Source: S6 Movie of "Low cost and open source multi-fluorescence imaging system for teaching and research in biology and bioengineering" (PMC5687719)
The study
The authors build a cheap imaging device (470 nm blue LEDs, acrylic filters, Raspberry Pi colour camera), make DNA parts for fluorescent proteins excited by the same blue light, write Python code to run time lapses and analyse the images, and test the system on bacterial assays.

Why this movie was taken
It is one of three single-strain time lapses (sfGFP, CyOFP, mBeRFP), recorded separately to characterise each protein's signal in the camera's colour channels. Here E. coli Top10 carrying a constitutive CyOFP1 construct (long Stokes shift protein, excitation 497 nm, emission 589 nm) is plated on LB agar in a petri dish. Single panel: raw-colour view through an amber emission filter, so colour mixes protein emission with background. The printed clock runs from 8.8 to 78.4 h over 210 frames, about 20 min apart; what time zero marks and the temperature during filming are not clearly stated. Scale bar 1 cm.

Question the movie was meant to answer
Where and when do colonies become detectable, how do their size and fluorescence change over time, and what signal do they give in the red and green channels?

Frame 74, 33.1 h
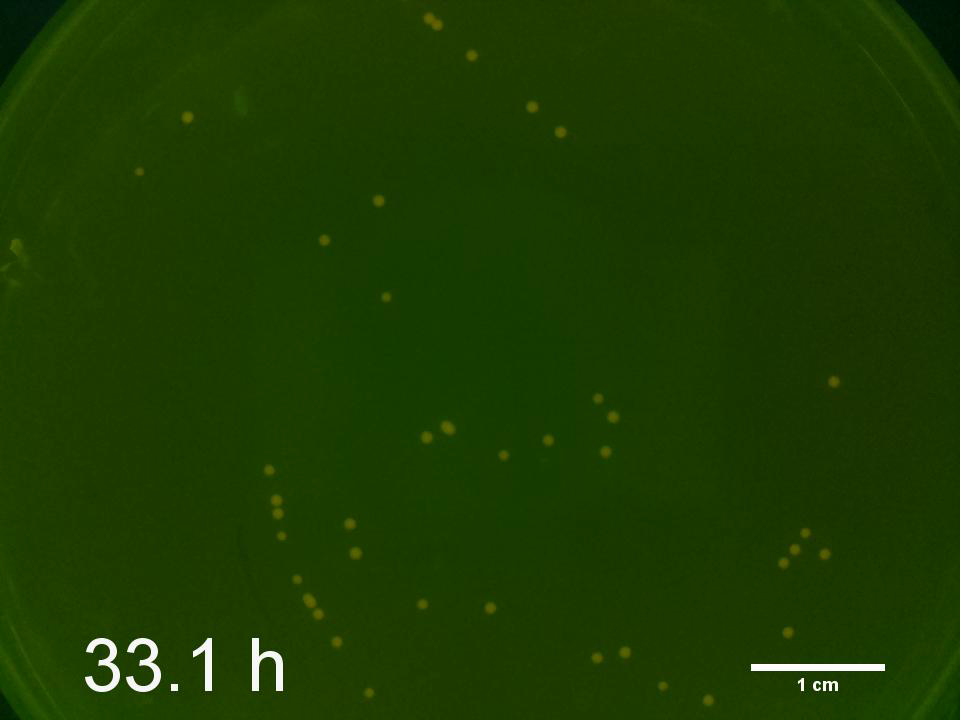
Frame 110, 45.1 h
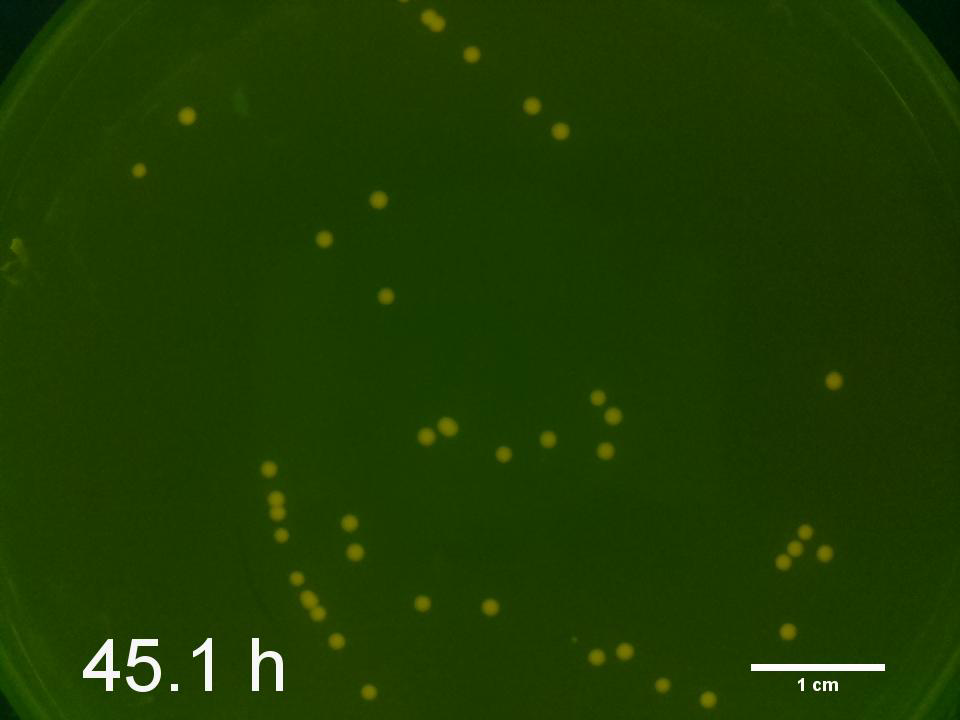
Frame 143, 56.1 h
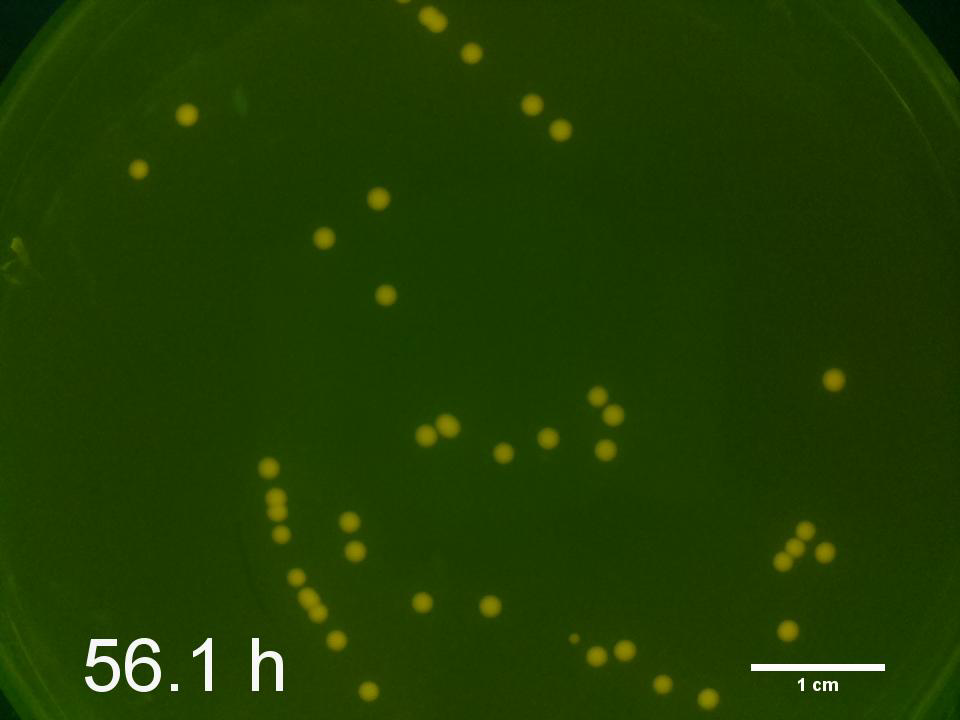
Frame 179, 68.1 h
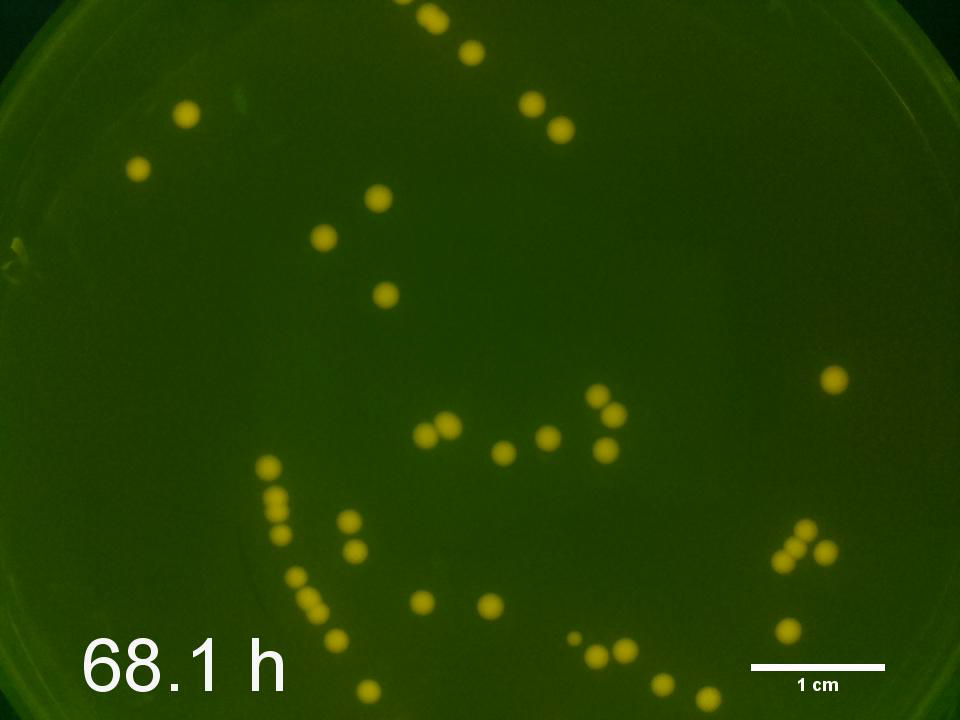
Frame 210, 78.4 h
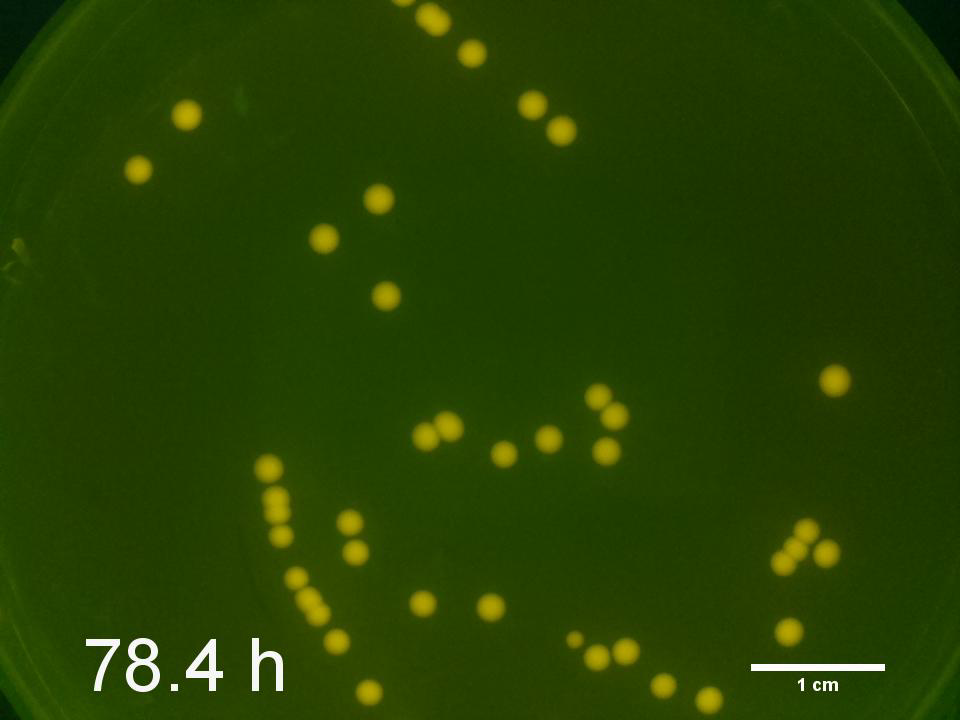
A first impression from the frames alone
Edge speed follows the plate clock and not colony size or age. Frames (measurements in the notes): from 56.1 to 68.1 h well-spaced clones widen from about 1.7 to 2.0 mm and the late clone from about 0.9 to 1.2 mm, the same 0.3 mm. From 68.1 to 78.4 h both gain about 0.2 mm. When the main clones were themselves 0.9 mm wide (33.1 h) they gained about 0.45 mm in 12 h, so at matched size the late clone is about a third slower. Inference: a plate-wide change, such as nutrient depletion, waste, drying or a temperature drift, sets the margin's speed from at least 56 h. This qualifies the view that the late clone simply repeats the earlier course. Only one young clone is available and widths carry blur.

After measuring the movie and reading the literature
Late-starting colony widens slowly, like its older neighbours
One bacterial colony that became visible about 20 hours after the rest took longer to grow from 0.75 to 1.0 mm than all 33 measured older colonies had, and from 56 to 68 h its edge moved within the range of theirs; whether the whole plate or its crowded spot held it back cannot be told from one late colony.

One CyOFP colony on this plate became visible about 20 h after the rest, at 39 h against a median of 18.6 h. The first reader saw it gain as much width per hour as much larger colonies and inferred a plate clock that overrides size and age.

What the needed tests do not support comes first. After 68 h the equality depends on the edge definition: half-maximum makes the late clone nearly three times faster than its elders, steepest slope makes them equal. Whether size matters also depends on it: with the half-maximum edge larger clones are slower, with a disc fit they are not. Age can hardly be tested, because there is one very late clone and the others appeared within a few hours of each other. No other movie opened gives a clean repeat; the S5 late clone is too small.

What stands is narrower. From 56 to 68 h the late clone moved at 10-12 um/h, within the 10-90% range of its contemporaries by three edge definitions. To pass from 0.75 to 1.0 mm it needed 12.3 h, longer than 33 of 33 early clones (median 8.7, maximum 11.7 h). With the steepest-slope edge the medians agree, but at least one early clone was slower. So it did not simply repeat the early course.

The cause is untested. Crowding was my first choice, because the late clone is 2.1 mm from an older neighbour and the disc fit links late speed to free agar in three movies. Further tests weakened it. With the half-maximum edge that link is weak here and reversed in S5, holding only in S7. None of 11 crowded early clones was as slow at matched size. The late clone was not slower towards its neighbour at 56-68 h, although 18 of 24 contemporaries were. A general change of the plate fits these better, but an intrinsically slow clone fits the matched-size result as well.

A shared physical factor can act in this set-up. In S5 28 of 28 colonies slowed near 45 h and 27 of 28 sped up again, though the steepest-slope edge gives only 21 and 15. Temperature is a guess; none is given for these time lapses in the passages read. In the main movie any such recovery is weak, 18 of 33.

The source paper plots slowing of colony area on another plate and does not discuss the late colony. ColTapp already describes staggered colonies slowing as neighbours compete. Left over is one late clone's matched-size comparison. Cells spotted at staggered times, near and far from older colonies, at logged temperature would decide.

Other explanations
1. Plate-wide change (temperature, general depletion, drying): about 0.35 as the main part here; included in the 0.6 above. For: no directional effect and no crowded early clone as slow. In S5 28 of 28 early clones slow from 34-41 to 43-52 h and 27 of 28 speed up again at 54-60 h (half-maximum; median 15.5 to 8.3 to 12.4 um/h). Recovery is not expected of depletion; temperature is my inference, as the passages read give none for these time lapses and name temperature control as future work. Against: steepest slope gives only 21 of 28 and 15 of 28, brightness gain barely recovers, and in the main movie 30 of 33 fall but only 18 of 33 rise again. 2. Intrinsically slow clone (mutant, damaged cell, plasmid burden): about 0.2; one clone cannot exclude it, and it predicts the matched-size result equally. 3. Edge measurement (blur, brightening, dome profile): about 0.1 as full cause; it does explain the disagreement after 68 h and probably the conflicting size and area links.

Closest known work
Nearest: PMC7528005 (ColTapp, opened at passages). Staphylococcus aureus colonies grow linearly, then saturate as neighbours compete; the deviation depends on plate density, Voronoi area and colony age, earlier colonies deviating more at a given time. Same: staggered colonies slowing as the plate fills. Differs: it says colonies that start late normally reach similar linear speeds; the passages read do not compare one very late clone with older neighbours at matched size. Left as new: only that single-clone comparison in E. coli. PMC8051089 (opened): E. coli colony size follows Voronoi area increasingly with time; size, not edge speed. ColTapp names Chacon et al. for the Voronoi idea, which I did not open. PMC12106844 (opened): E. coli radial expansion linear to about 50 h, until nutrient is exhausted; single-colony physics. PMC9123444 (opened): scanner tracking; passages returned did not show this comparison. PMC6411370: abstract only.

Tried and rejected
Fixed-threshold edges: move with brightness. Disc fits below about 0.5 mm: width and blur trade off, so the S5 late clone's 21.8 um/h was not used. My first reading, that free agar sets late speed and explains the late clone (predicted 11.4, observed 11.8), was weakened because it depends on the edge definition and the directional test went against it. The S5 counterpart of that prediction also failed (12.9 against 21.8, an unreliable fit). Open-agar late-ish clone (row 170, column 138): not a clean exception; it kept 13.2-15.0 um/h at 56-68 h but needed 14.7 h for 0.75-1.1 mm against a median of 12.0. Drift: shifts 0.1 px or less in the main movie, up to 1.5 px in S5. S8: no separate late group (24.7 to 41.3 h, 5th to 99th percentile), no speeds fitted. A first multi-movie run crashed and was repeated.

